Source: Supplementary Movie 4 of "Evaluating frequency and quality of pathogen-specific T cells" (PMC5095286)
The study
The authors develop a fluorescence microscopy assay that follows intracellular calcium in individual human CD8 T cells. The cells are packed into a monolayer on antibody-coated glass (non-blocking anti-LFA-1) so that they can present added peptides to each other.

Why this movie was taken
It applies the assay to a clinical sample. Polyclonal CD8 T cells were purified from frozen blood cells of a patient, taken 152 days after a bone marrow (haploidentical stem cell) transplant; cytomegalovirus (CMV) had reactivated on day 22. Cells are loaded with Fluo-4 (green, brighter when calcium rises). A background image was recorded, then a pool of 14 CMV peptides (ProMix) was added at 9x10-5 M. One field, single panel, 10x objective, one image every 60 s for about 12 min (13 frames). The first frame is probably the background image before peptide, but this is not labelled. Quantitative measurements in the study were made at room temperature. No clock or scale bar is printed.

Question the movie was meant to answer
Does calcium change in any of these cells after the peptides are added, in how many, and with what time course?

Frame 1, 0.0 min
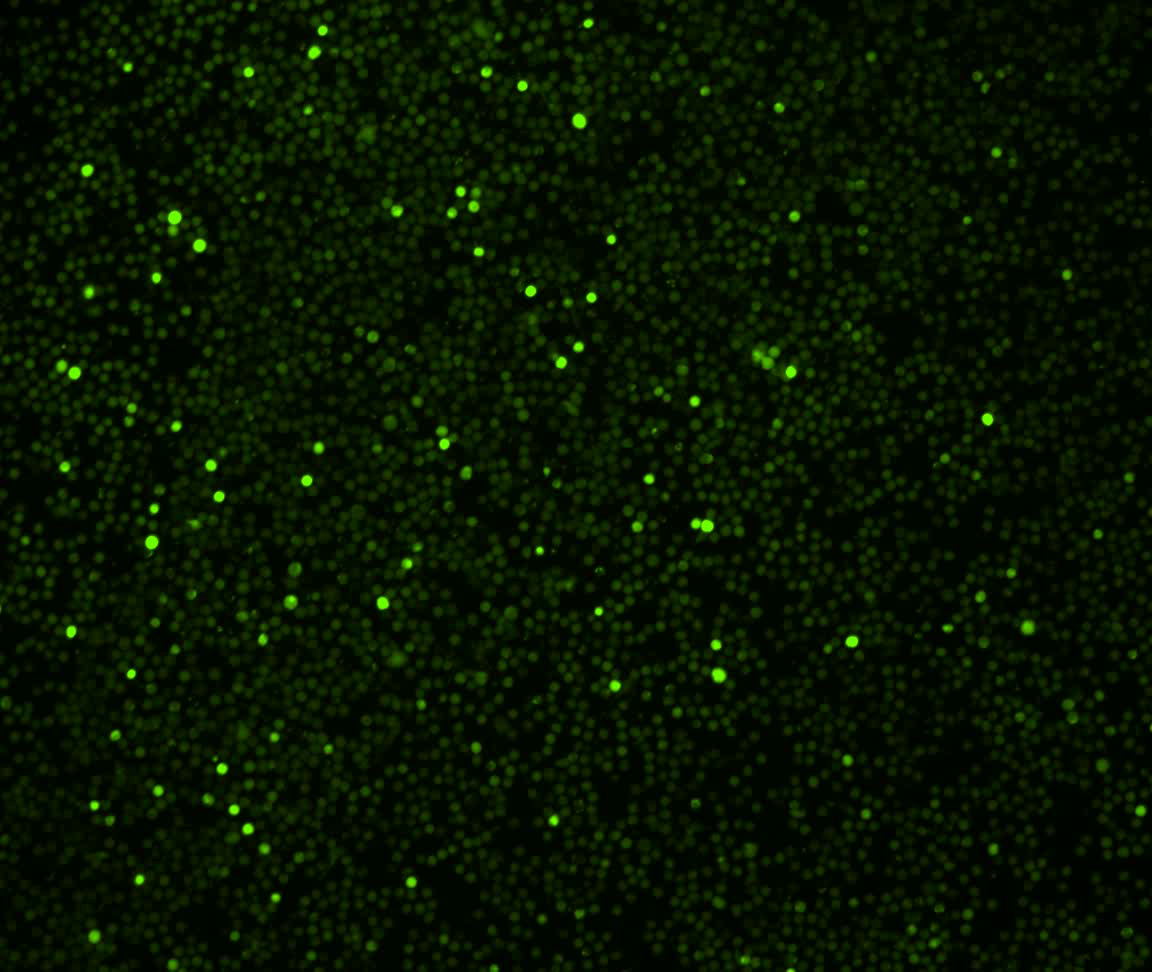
The CD8 T cells here act as both responders and antigen-presenting cells. Each carries HLA class I molecules that can take up added peptide from the medium and display it to the T-cell receptors of its neighbours, which is why the cells are packed into contact. In a T cell whose receptor fits, work in other systems shows that Lck and ZAP-70 activate PLCγ1, IP3 empties the endoplasmic reticulum calcium store, and STIM1 opens Orai1 channels to sustain calcium entry. That calcium drives NFAT signalling and supports killing. The CMV pool should therefore trigger only the clones that recognise one of its peptides on the patient's HLA types, perhaps expanded by the earlier reactivation.

For now the population is largely at rest: thousands of small, round cells form a nearly continuous layer with dim Fluo-4, as expected of low cytosolic calcium. Several dozen scattered cells are already bright. If this is the background image, peptide cannot explain them; they are probably thaw-damaged or dying cells that have lost calcium control, spontaneously signalling cells, or cells that loaded more dye. A single image cannot separate these, so a response must be judged as a rise within a given cell, not by brightness alone.

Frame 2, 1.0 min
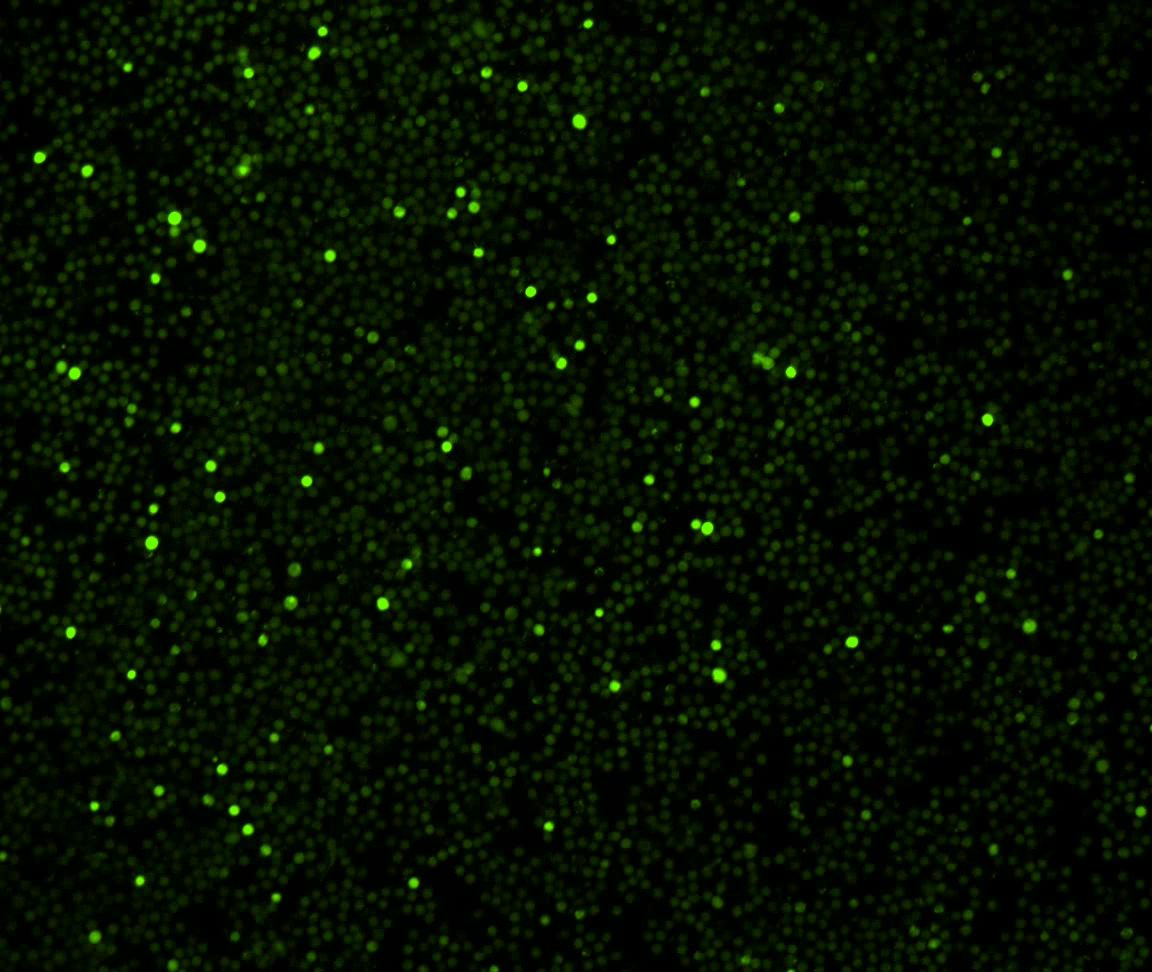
The clone-level response, if it has begun, is confined to a few cells. The resting layer stays dim, so nothing has caused a general calcium rise, and nearly all the cells that were bright at the start remain bright in place. That steadiness fits damaged or heavily loaded cells better than brief spontaneous calcium spikes, though one minute cannot settle it.

About four bright cells now stand where none did before, three in the upper left of the layer and one near its centre. Two of them, the innermost of the upper-left three and the one near the centre, coincide with dim cells that were already there, so their Fluo-4 probably rose within the minute, fast enough for receptor-triggered store release followed by Orai1 entry. The brightest newcomer, near the left edge, sits in a space that held no cell, so it drifted in, and another is blurred, as if lying above the layer. Losses match these arrivals: a sharp bright cell on the left has gone and left an empty space, and a blurred one farther down has vanished. Loose cells were therefore stirred in this minute, and the haze between cells fell across the field, so the peptide was probably added now. That reading is indirect, because the fall in haze could also come from the camera.

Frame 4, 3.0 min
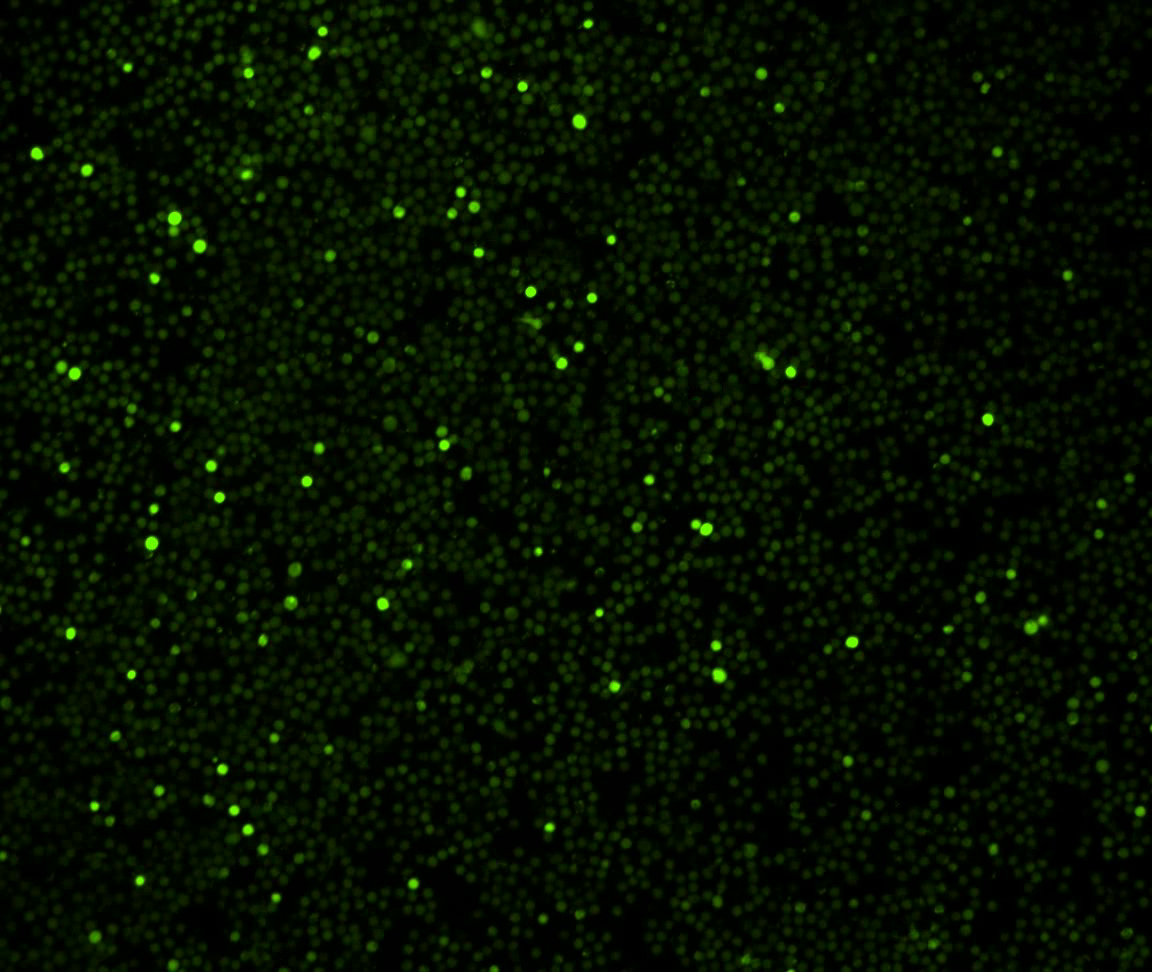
A few individual T cells are now changing their calcium while the population stays at rest, as expected if only rare clones recognise a CMV peptide. Near the top of the layer, one cell's Fluo-4 rises sharply in place by 2 min and has partly faded by 3 min, a brief signal. Two dimmer cells toward one side brighten in place by 3 min. A bright cell that appears close by at 2 min, against an already bright neighbour, is a weaker case: it stands where no cell was visible before, so it may have drifted in already bright.

Other cells go the opposite way. One in the upper left fades stepwise but remains visible in place, so its calcium probably fell as pumps (PMCA, SERCA) outpaced entry. Another, right of centre, stays fully bright at 2 min and by 3 min leaves only a faint remnant no brighter than a resting cell and without a clear cell body, so lysis with dye loss or detachment explains it better than calcium recovery.

So not every bright cell is permanently damaged, though most still hold steady. A blurred smear near the centre is probably a cell lying over the layer or squeezed into it. Only about a dozen cells rise over these two minutes, against a handful that fall, so they cannot yet be separated from spontaneous signalling.

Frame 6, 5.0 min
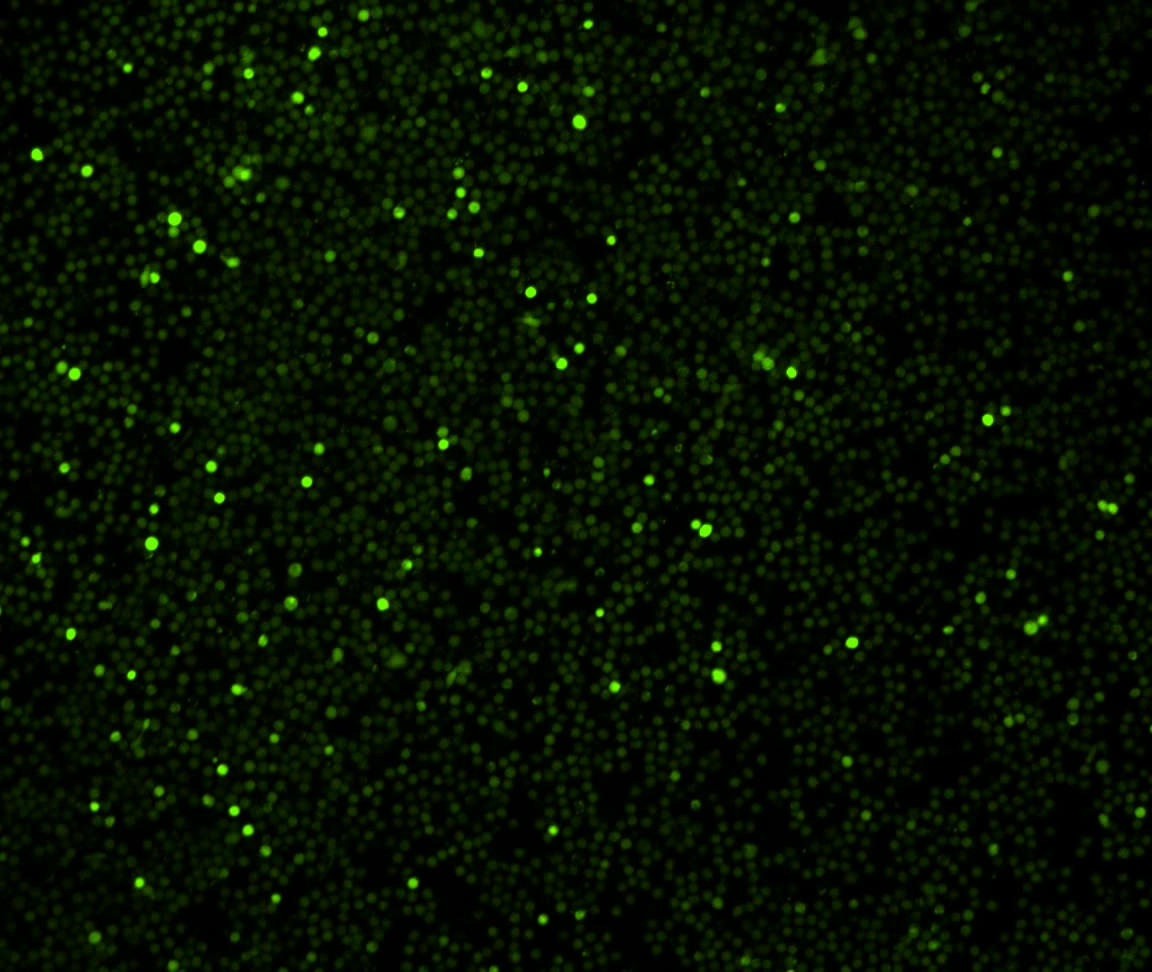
Calcium signalling now begins in scattered T cells across the layer. A first dozen or so rise from 3 to 4 min, mostly modestly, and by 5 min about fifty cells stand clearly above their earlier Fluo-4, roughly three times as many as at 4 min. Several are sharply focused in the upper left, along the left side and toward the right edge, while their resting neighbours stay dim. That pattern fits rare, separate clones recognising peptide, with store release and Orai1 entry raising calcium within a minute. A general disturbance of the layer would not pick out so few cells.

The pick-up over two successive images suggests that peptide–HLA on neighbouring cells is reaching a level that many receptors can detect, or that peptide is only now reaching them. With one image a minute, the onsets within each step could be well spread out. A few newcomers are smeared or blurred, so loose or overlying cells could account for some of them.

One cell near the top, bright at 3 min, has come back close to its resting level and is still there, so its signal was a brief one that pumps could have cleared. Most of the initially bright cells remain steady. Whether the new signals persist is the next test.

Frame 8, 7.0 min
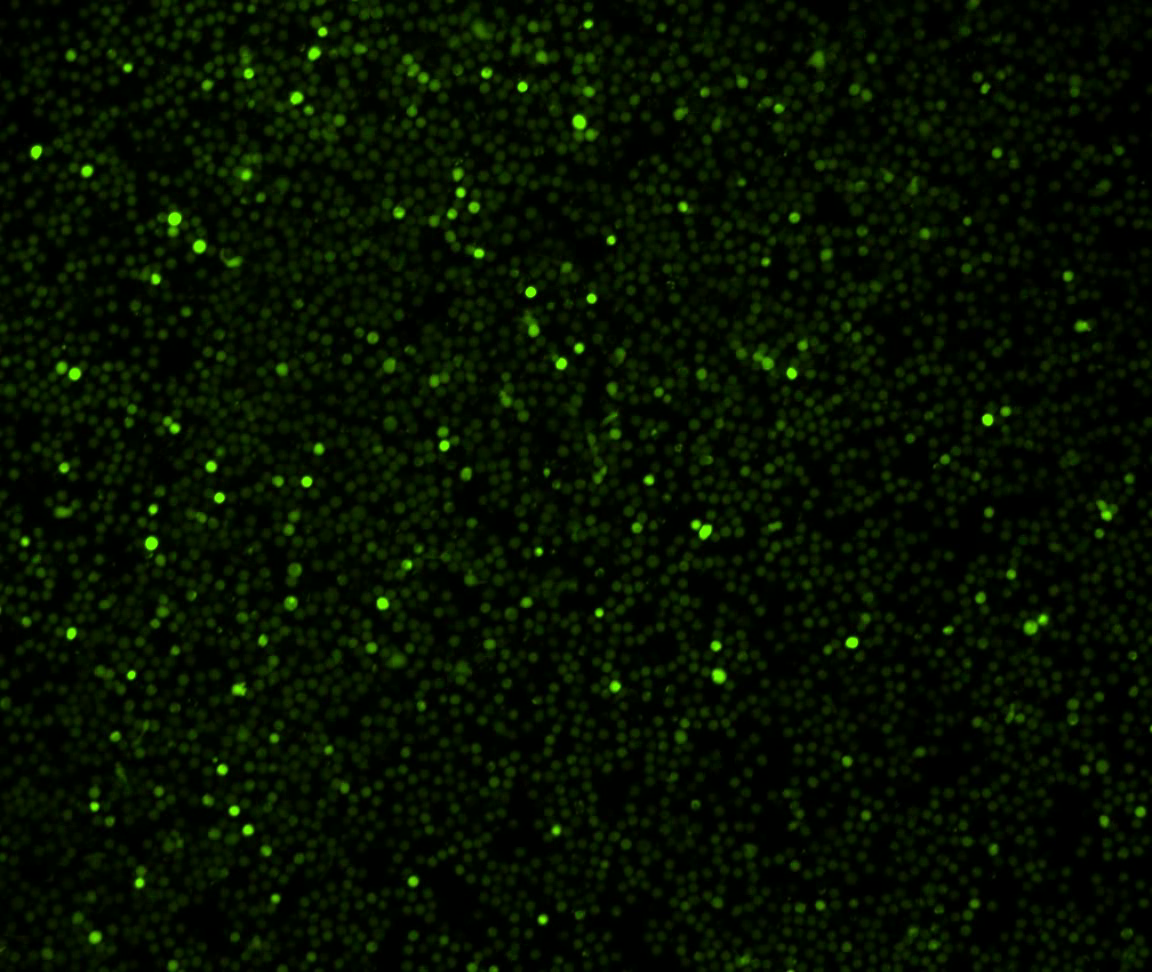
More T cells raise their calcium over these two minutes, but one after another and mostly to moderate levels. About 45 to 50 cells start in each minute, and the number standing above their early level roughly doubles, from about 50 at 5 min to 110 at 7. Right of the upper centre, one cell is dark at 5 min, visible at 6 and brighter at 7. Other cells light up by 6 min and remain raised at 7, and a further scatter appears only at 7 min, including several near the top. Such staggered starts fit individual cells reaching their receptor threshold at different times as neighbours load peptide.

Near the lower left corner, a cell that was bright at the start and had slowly dimmed climbs again in place, so at least one of the early bright cells can still regulate its calcium. Other signals fade: one left-edge cell dims progressively, and another at the top falls stepwise almost to rest by 7 min while remaining in place, which fits pumps clearing calcium. Most initially bright cells hold steady.

Near the centre, an elongated cell keeps its position from 6 to 7 min, so it is probably polarised or squeezed between neighbours rather than drifting. Without a no-peptide control, CMV specificity remains unproven.

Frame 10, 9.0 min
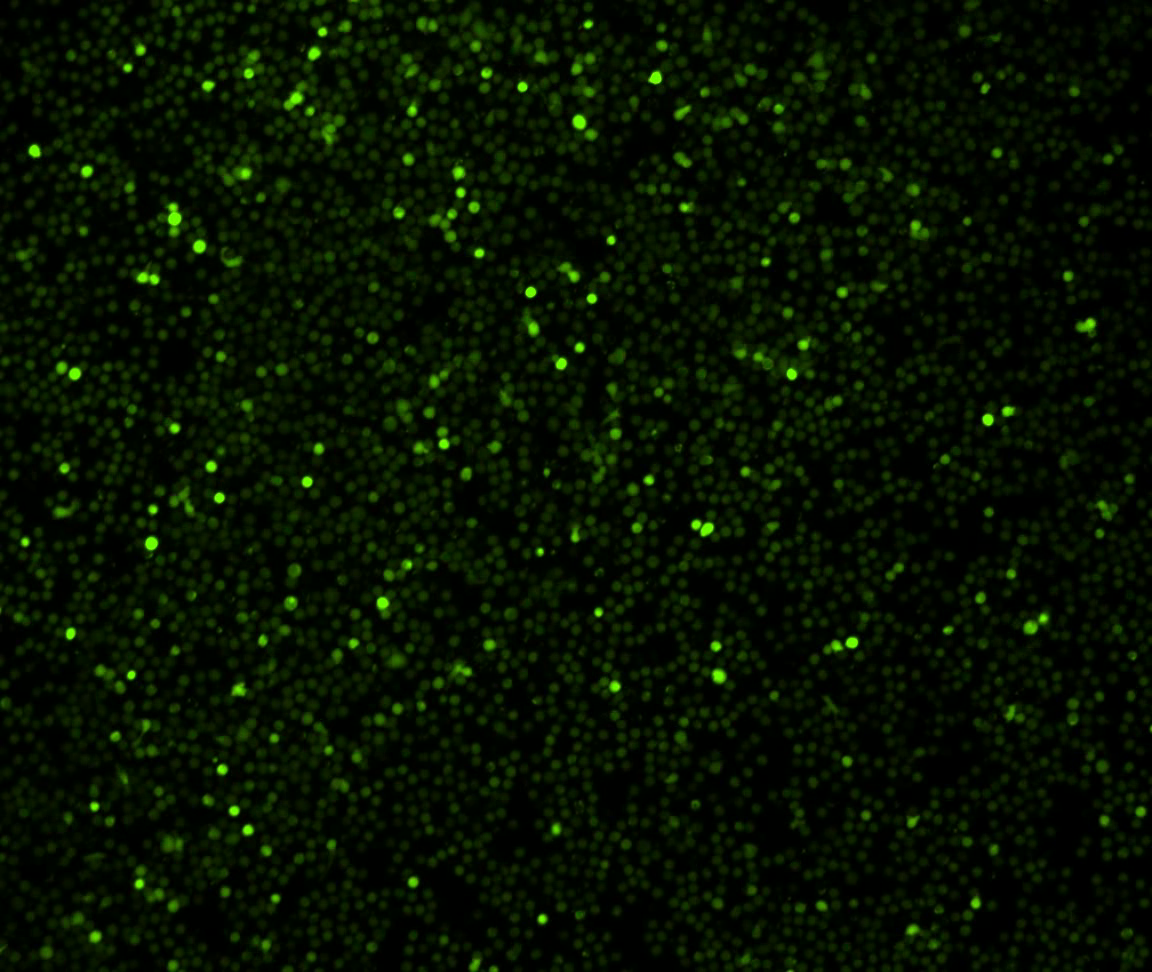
Calcium signalling is still recruiting new T cells, and the recruitment is speeding up: about 60 cells start in the minute to 8 min and about 80 in the next. Near the top of the layer, one moderately dim cell becomes strongly bright at 8 min and stays so at 9. Others climb more gradually, including a cell above the centre and several beside already bright neighbours. An abrupt start that holds fits store release followed by Orai1 entry. Slower climbs probably reflect weaker or later receptor engagement.

By 9 min nearly 180 cells, especially across the upper layer, stand above their early Fluo-4, mostly at moderate levels. The resting cells between them have not brightened measurably since 1 min, so the calcium rise belongs to individual cells. That argues against a shared stress or an exposure change and fits a strongly expanded set of CMV-reactive clones, though it does not prove it.

Most initially bright cells remain steady. In the upper left, a cell that lit up by 5 min dims slowly and takes a crescent shape around a dark, round neighbour, so it is probably wrapping or squeezing past that cell as its calcium falls. The elongated cell near the centre dims at 8 min and brightens again in the same place at 9, which supports a stretched cell held between neighbours with fluctuating calcium.

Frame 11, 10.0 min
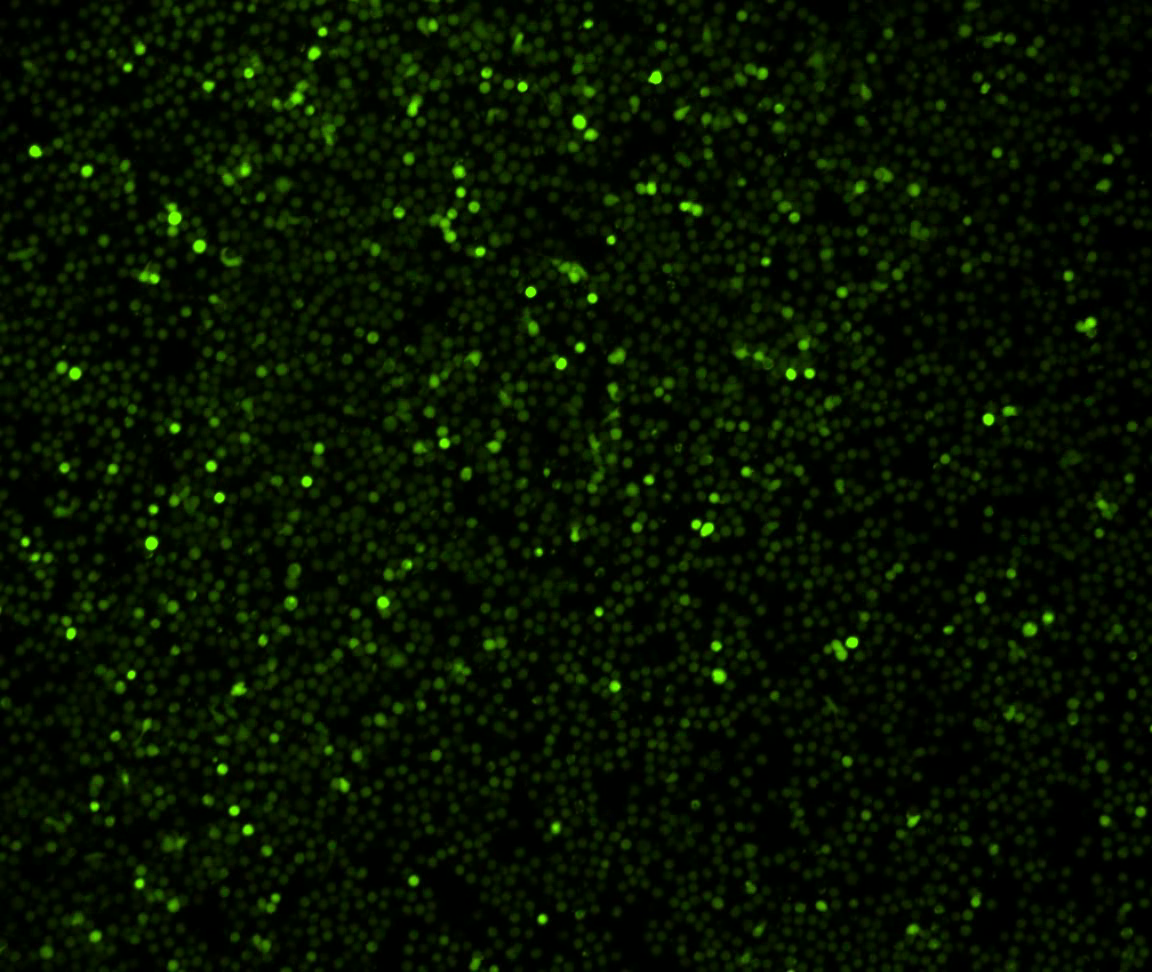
Individual T cells are still switching on their calcium ten minutes in, some of them within a single minute. Right of centre, a cell touching a long-bright neighbour goes from near-resting to strongly bright, and above the centre a cell rises from the dim layer while a nearby pair also brightens. These are sharply focused cells among unchanged neighbours, which fits each receptor triggering store release and Orai1 entry on its own schedule. Several begin beside already bright cells, but nothing here shows that a signal passes between neighbours.

Some signals come back. A cell near the top that lit at 2 min and had returned close to rest by 5 brightens again in place. In the upper left, one of a bright pair, which was raised at 5 min, low from 6 to 8 and strongly bright at 9, now dims partly. Repeats like these fit stores that empty, refill and release again. In Jurkat T cells, antigen triggers calcium oscillations of this kind (PMC10641176), although one image a minute would catch only slow ones. The resting layer stays dim, which argues against general stress.

An irregular patch above the centre spreads over the minute, perhaps cells crawling or one lying above the layer. Most initially bright cells remain steady, and CMV specificity is still unproven.

